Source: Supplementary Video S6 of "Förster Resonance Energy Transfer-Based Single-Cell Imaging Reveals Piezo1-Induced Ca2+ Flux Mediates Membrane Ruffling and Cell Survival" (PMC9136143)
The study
The authors use fluorescent biosensors and live imaging of single cultured cells to study Piezo1, a mechanosensitive cation channel permeable to calcium. They activate it with the chemical agonist Yoda1 and examine calcium, signalling proteins and behaviour of the cell membrane.

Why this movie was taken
It is one of seven movies comparing membrane ruffling under different conditions. MCF-7 human breast cancer cells express GFP-cortactin, a cortactin fusion used as a marker of membrane ruffling, shown in greyscale (brighter means more GFP signal). These cells also received Rac1 N17, a dominant-negative form of Rac1. They are in CO2-independent medium at 37°C and are given 1 µM Yoda1 during the recording; a "+ Yoda1" label marks treatment. Single widefield fluorescence panel. The printed clock runs from 00:00:00 to 00:31:00, read as 31 min; about 63 distinct frames suggests roughly 30 s per frame. No scale bar is visible.

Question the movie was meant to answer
How do the cell edges and the GFP-cortactin signal behave before and after Yoda1 in cells with dominant-negative Rac1?

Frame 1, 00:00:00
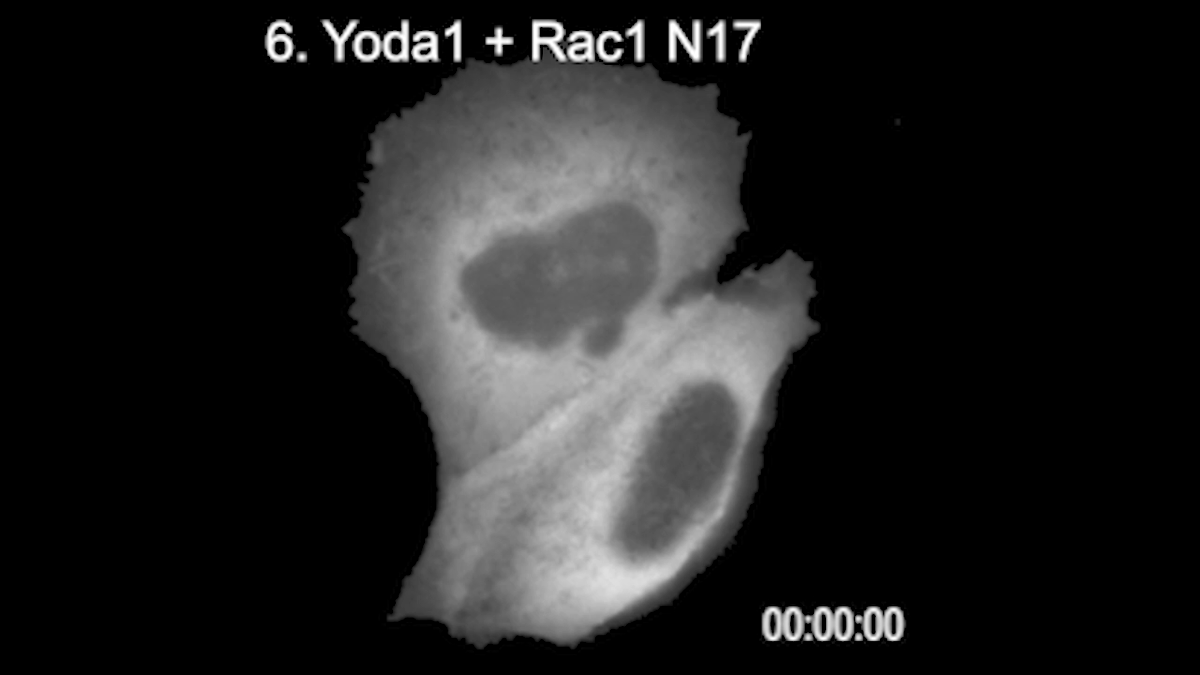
Two neighbouring MCF-7 cells, pressed together along a diagonal border, rest with their cortactin mostly in the cytoplasm rather than gathered at the edges. Cortactin binds Arp2/3 and stabilises branched actin, so a cell that builds a ruffle normally concentrates it in a band along the protruding membrane. Active Rac1 usually drives that building by switching on the WAVE complex, which activates Arp2/3. Rac1 N17 holds on to the exchange factors that would load Rac1 with GTP, so this route should be weakened here. Yoda1 will open Piezo1 and let calcium in; the test is whether the cells can still convert that into ruffling without normal Rac1 activation.

For now, both cells exclude GFP-cortactin from their nuclei, one of which is lobed with a small bud or micronucleus beside it. The signal peaks around the nuclei and fades into the thin periphery, which in widefield largely follows cell thickness. The free margins carry short points, probably retraction fibres or small adhesion sites, joined by smooth concave stretches that suggest edges under tension. Neither cell shows a continuous cortactin-rich rim, so ruffling looks low, although a single frame cannot show whether the edges are moving.

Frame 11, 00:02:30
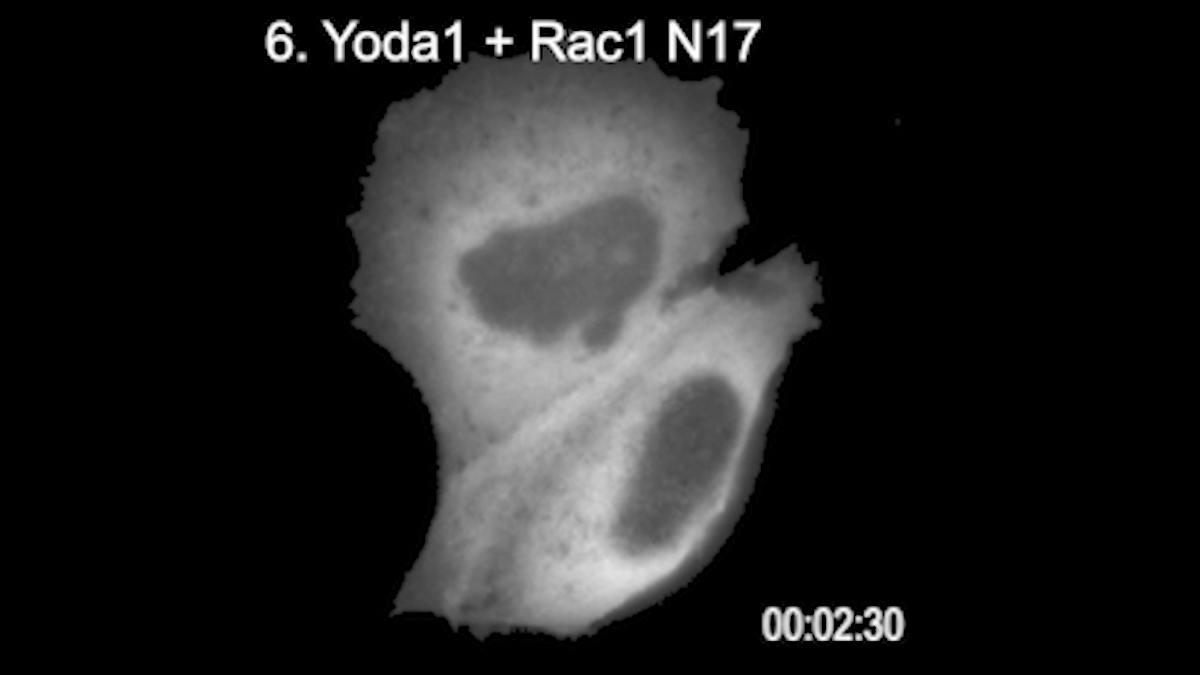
Before any Yoda1 label appears, both cells hold their shape with little net protrusion, so this stretch serves as the baseline the earlier single frame could not give. Most marginal points and the concave stretches between them persist for two and a half minutes, which fits edges pinned at stable adhesions and held under actomyosin tension, although neither adhesions nor myosin is labelled. Cortactin stays mostly cytoplasmic and builds no lasting rim, as expected if Rac1 N17 is keeping WAVE and Arp2/3 activity low; without a control cell, naturally quiet MCF-7 edges would look the same.

The local changes are on the upper cell, along the side away from its neighbour. At the shoulder, a small cortactin-rich patch spreads out and dims within the first minute and is gone by 00:02:00, and the margin there draws in a little. Below it, a few fine cortactin-bright lines just behind the lateral point also fade by about 00:01:30. Both are probably minor protrusions or folds collapsing, so residual edge turnover continues without spreading. The slight common shift of both cells is drift rather than migration.

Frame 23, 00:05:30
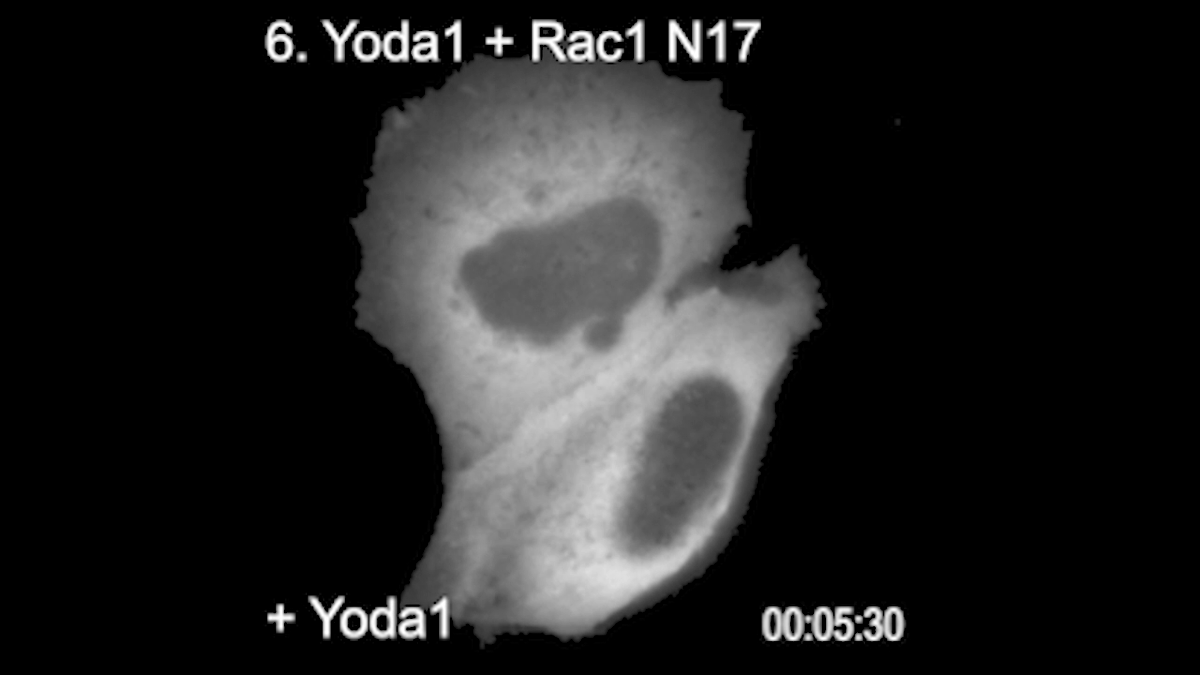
Yoda1 is now on the cells, labelled from 00:05:00, but in this first half minute neither cell converts it into visible ruffling. In other work Yoda1 raises calcium through Piezo1 within seconds to a minute or so, so calcium is probably already entering, although nothing here reports it. The free margins keep their points and concave arcs, and cortactin remains cytoplasmic without a new peripheral rim. That fits Rac1 N17 blocking the step from calcium to WAVE and Arp2/3, but it is too early to separate a block from a delay.

The upper cell's shoulder is active again: a small cortactin-richer patch re-forms at about 00:04:00 to 00:05:00, and the edge beside it becomes notched. It is probably a minor ruffle or fold, and because it starts before the label, it looks like the same baseline turnover rather than a Yoda1 response. Both cells shift slightly together at the end, with sharper nuclear outlines, which suggests stage or focus movement rather than contraction.

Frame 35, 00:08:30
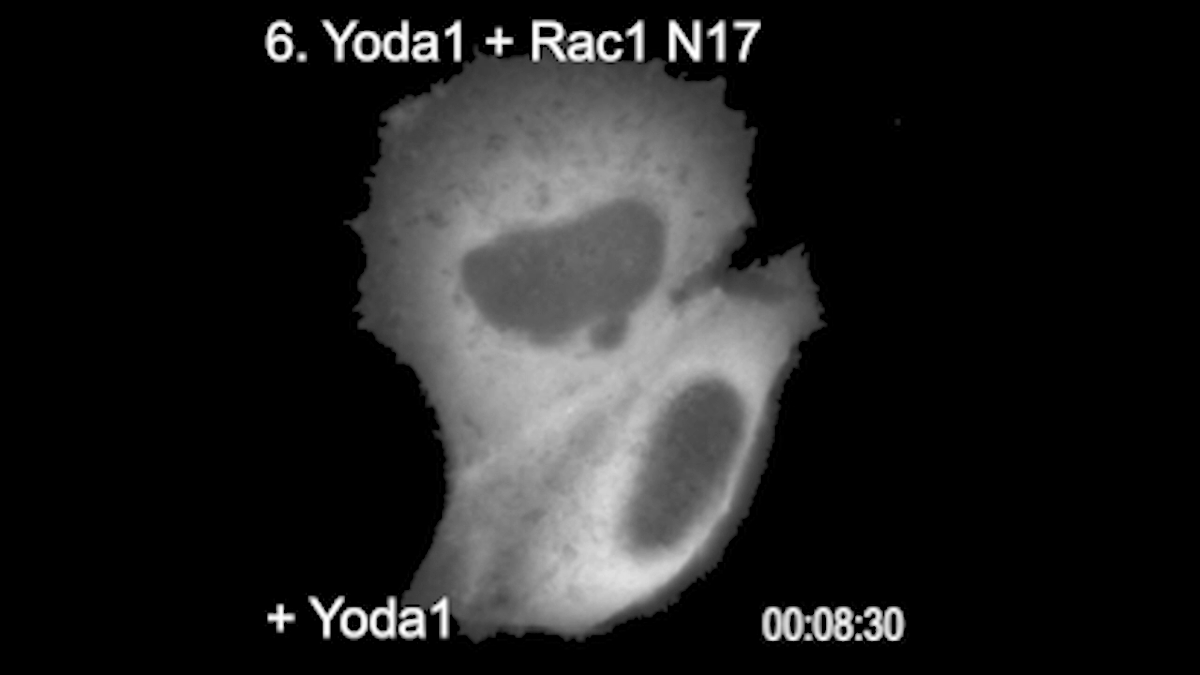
Three and a half minutes after the Yoda1 label appeared, both cells still fail to build ruffles. Cortactin stays mostly cytoplasmic, no continuous rim forms, and the area of the pair is unchanged. In the companion recordings of cells given Yoda1 without Rac1 N17, one with calcium specified in the medium, spreading has already begun by 00:08:30, with cell area up about 4% and 16%. The difference fits Rac1 N17 limiting WAVE and Arp2/3 activation, but it is still early, and this movie shows neither calcium nor Rac1 activity.

The edges are not inert. At the upper cell's shoulder the notch deepens by 00:06:00, closes over by 00:06:30 to leave a tiny enclosed gap, and fills in over the next minute; cortactin gathers there again by 00:08:30. Probably the margins on either side of the notch met and resealed, as a small fold would. The upper cell's previously smooth concave side gains several tiny points, one existing spike lengthens slightly, and the lower cell's projecting tip becomes more serrated. These may be filopodia-like extensions, which can form without Rac1-driven sheets, or retraction fibres left by slight edge withdrawal; the signal cannot distinguish them. The ridge along the shared border also softens, possibly as the overlapping membranes relax, but a small focus change could do the same.

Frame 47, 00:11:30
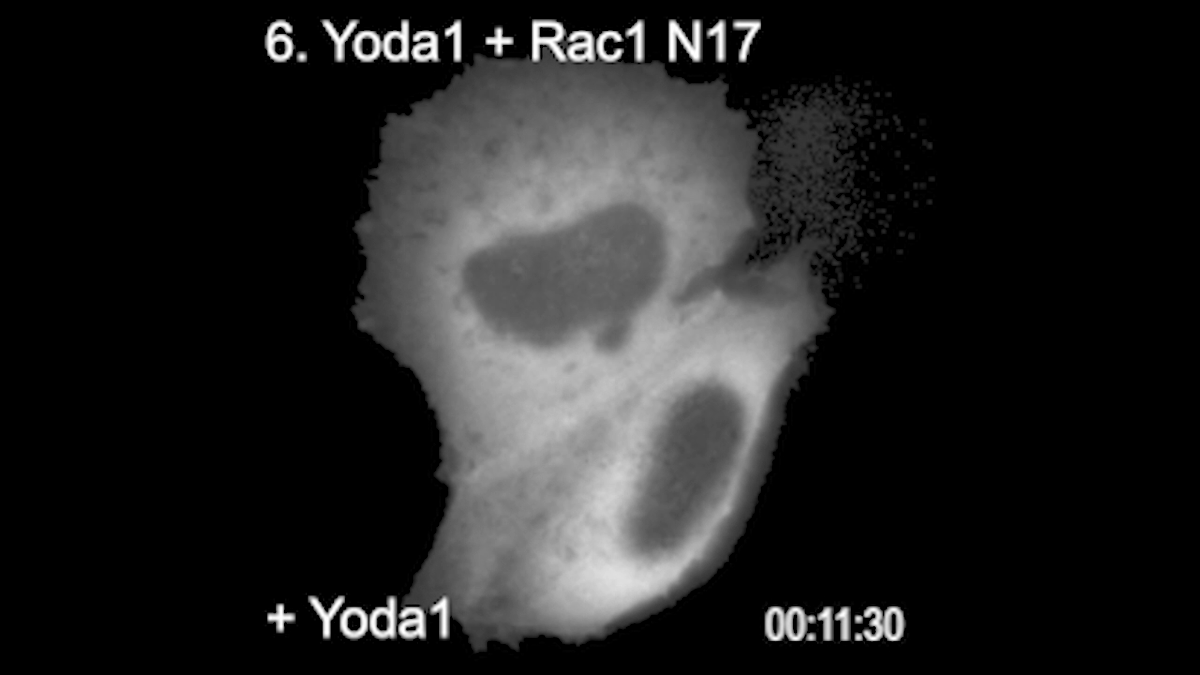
Six and a half minutes after the Yoda1 label appeared, the cells still have not turned channel activation into ruffling. Cortactin remains cytoplasmic, and neither cell builds a cortactin-rich rim or spreads a broad sheet. A merely slow response is becoming less likely, and the result continues to fit Rac1 N17 limiting WAVE and Arp2/3 activation, although calcium entry is still assumed rather than shown.

Small-scale edge turnover continues. The upper cell's shoulder patch has flattened by the end, its long lateral spike has shortened, and small points have appeared along the lower cell's far margin. Extension and withdrawal remain local and roughly balanced.

The grainy haze beside the cleft appears only in the last frame and has no cell outline, so it is probably out-of-focus fluorescence from something floating by, not shed membrane or a ruffle. With softer focus there too, the slightly wider dim margins at the cleft and along the lower cell cannot be taken as protrusion.

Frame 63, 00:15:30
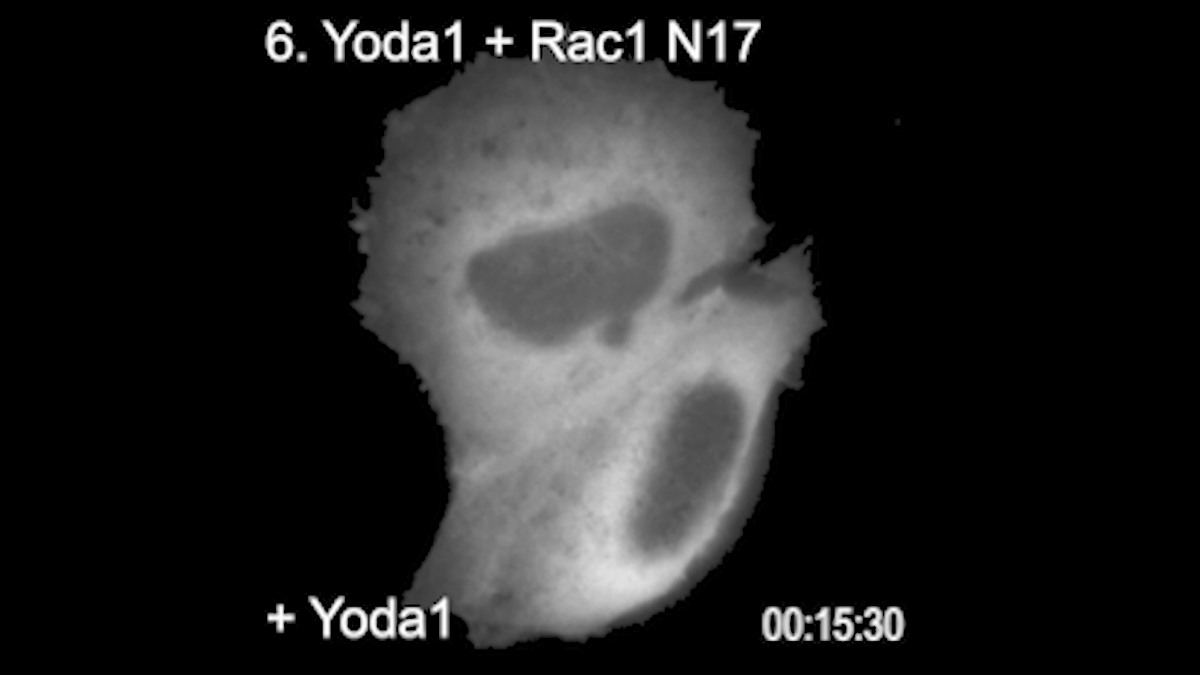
More than ten minutes after the Yoda1 label appeared, the cells remodel their edges only in small steps and still build no extended ruffle. The longer this lasts, the less a simple delay explains it; weakened Rac1 signalling to WAVE and Arp2/3 remains a good fit, though this cell pair cannot show that Rac1 N17 is the cause.

The most active site is the upper cell's lateral point. From about 00:13:00 its base broadens into a small cortactin-rich cluster that sprouts two short branches and stays bright to the end. Cortactin can therefore still gather at the edge, probably on a little branched actin, but the cluster does not spread along the margin. The same cell briefly re-forms its shoulder patch near 00:13:30 and pushes a small thin point toward the cleft, mostly in the last minute or so.

The lower cell's foremost tip draws back slightly while a small dim lobe develops just below it, and the spike near the opposite end of the shared border disappears. These are probably short actin-based extensions mixed with retraction fibres, so residual motility persists without becoming coordinated ruffling. The notch between the upper cell's nucleus and its bud deepens until about 00:14:00, from a small nuclear shape change or tilt. The grainy haze was gone by 00:12:00, supporting the view that it was not a cell response.

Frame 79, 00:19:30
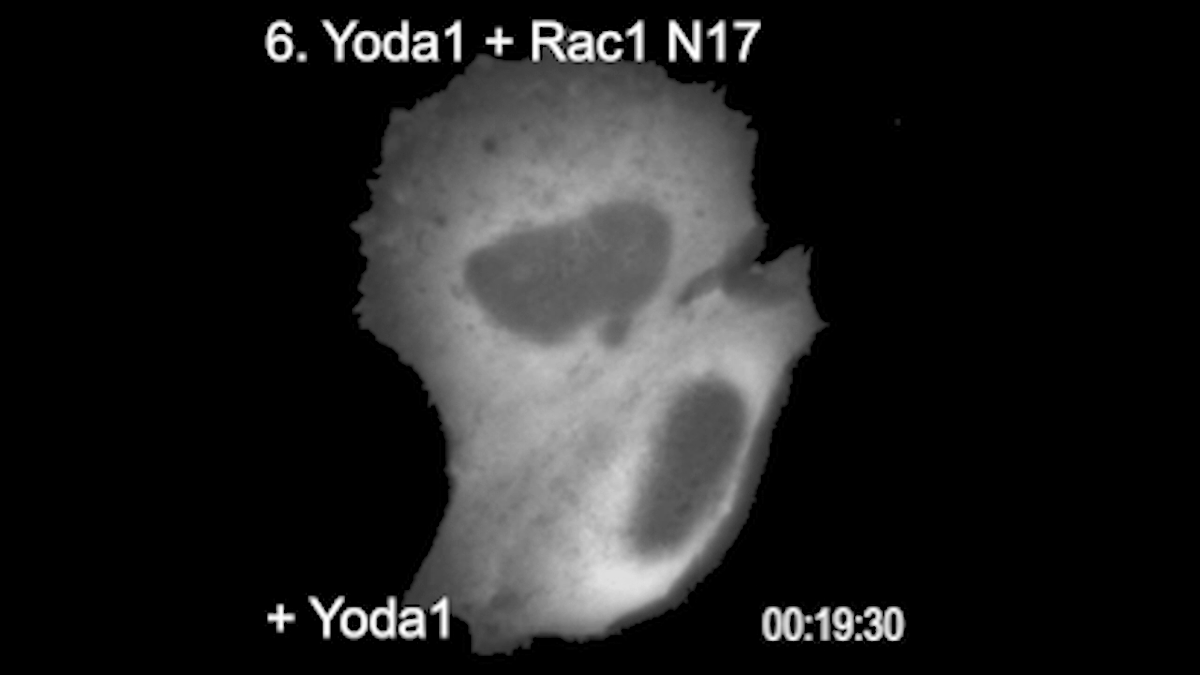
Fourteen and a half minutes after the Yoda1 label appeared, the cells still withdraw about as much edge as they extend and build no ruffle. In the upper cell, the lateral spike grows into a long thin process by 00:17:30, from a cortactin-rich base, and has pulled back by 00:19:30; the point toward the cleft is longest at 00:16:30 and then withdraws. Their thin shape and growth within a minute or two suggest filopodia-like extension, which can proceed without a Rac1-driven sheet. In the lower cell, the small dim lobe below its foremost tip shrinks within the first minute and is gone by 00:17:30, leaving a straighter, tauter-looking edge. Cortactin never concentrated in that lobe, so it was probably a thin protrusion that lacked sustained branched-actin assembly.

A slower change is also under way in the upper cell. The flank above the cleft, steady before the label, is now about 13% brighter than before it, while the opposite flank is a few percent dimmer. The rise is broad rather than a bright rim, so that side is probably thickening as cytoplasm shifts toward it; widefield imaging cannot separate thickness from cortactin enrichment.

The cells can therefore still make short-lived extensions. This fits Rac1 N17 preventing their growth into ruffles, although Piezo1 activation and Rac1 inhibition remain unmeasured here.

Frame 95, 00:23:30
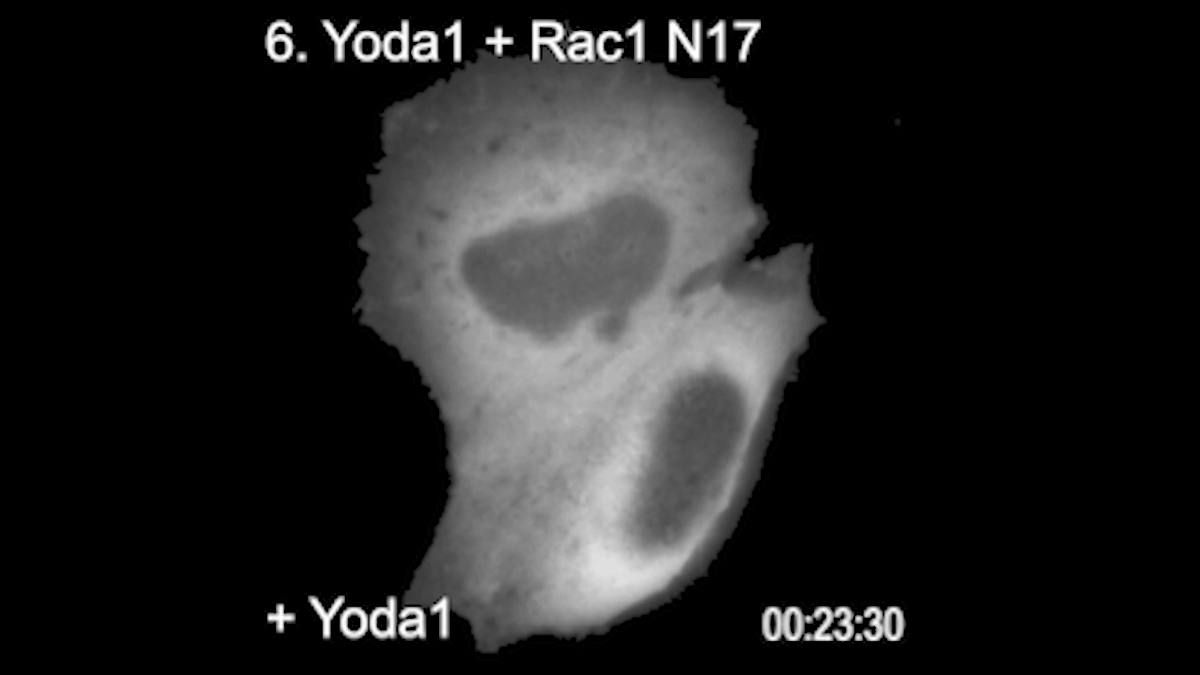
Eighteen and a half minutes after the Yoda1 label appeared, the cells keep trimming and re-forming small stretches of edge without building a ruffle. In the upper cell, the shoulder patch returns from about 00:20:00 as a short cortactin-rich band, then breaks into smaller bright spots as the margin bulges slightly. Because this spot was already active before treatment, it is better read as continued baseline turnover than as a late response to the agonist.

At the cleft, the same cell pushes out a small frilled lobe, which reaches furthest near 00:22:00 and has only begun to draw back by the end. The lobe looks like a brief attempt at a sheet, but no bright cortactin rim forms along it. The lateral spike stays short, and the points on the opposite margin become blunter. The lower cell's basal foot narrows to a point, while a small tooth forms below its foremost tip by about 00:22:00 and remains.

Local contraction and adhesion release probably balance these short actin-based extensions. Cortactin gathers only in small, short-lived patches, so nothing suggests sustained branched-actin assembly at the edge, in keeping with Rac1 N17.

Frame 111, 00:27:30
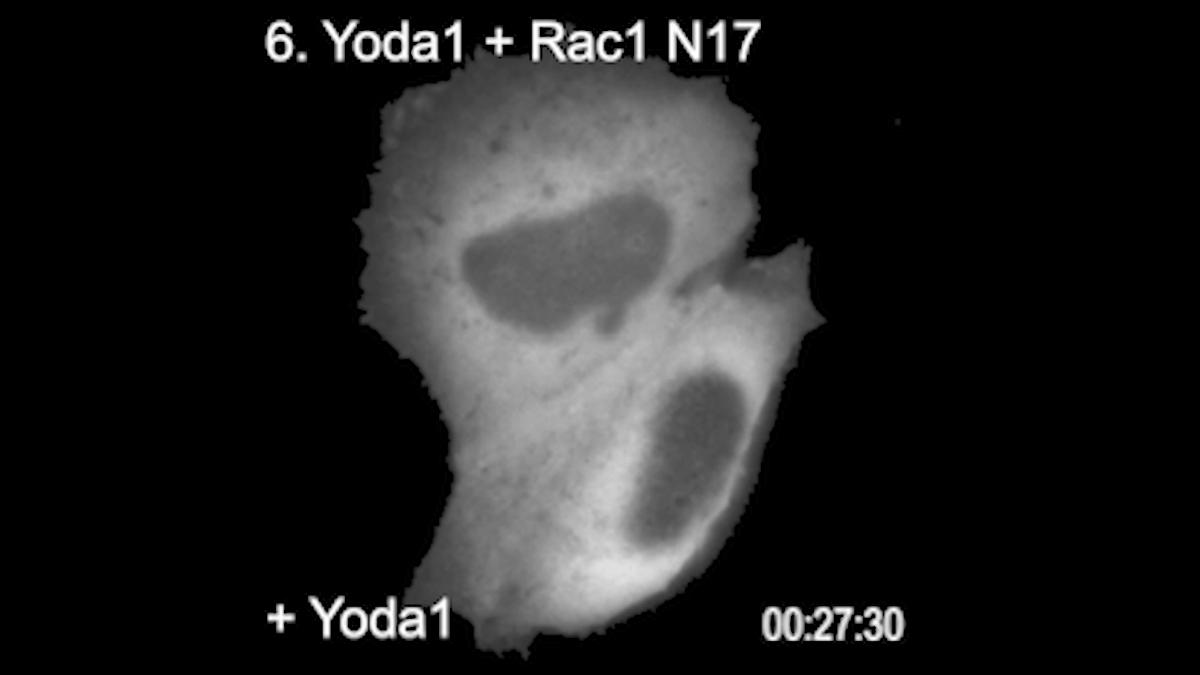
Twenty-two and a half minutes after the Yoda1 label appeared, the cells still extend and withdraw edge locally without assembling a ruffle. The lower cell shows the quickest cycle: the small tooth below its foremost tip lengthens into a short spike by 00:24:30, has largely pulled back by 00:25:30 and is nearly gone by the end. Its growth and loss within minutes favour a brief actin-based extension over a passive retraction fibre, although actin itself is unlabelled. The lower cell's narrowed basal foot broadens late into a toothed margin, a small local gain.

In the upper cell, cortactin gathers at the shoulder into a short band along the margin at about 00:24:30 to 00:25:30, then breaks into faint folds without spreading: the nearest thing to a ruffle here, but small and brief. The rounded lobe at the cleft withdraws. The flank above it keeps brightening, to about 19% over its pre-Yoda1 level, and its margin edges outward, still without a rim; that side is probably thickening.

None of these sites develops a sustained cortactin-rich rim. Residual protrusion probably uses Rac1 activity that escapes inhibition or other routes, such as Cdc42 and formins, too weak or too local to build a sheet.

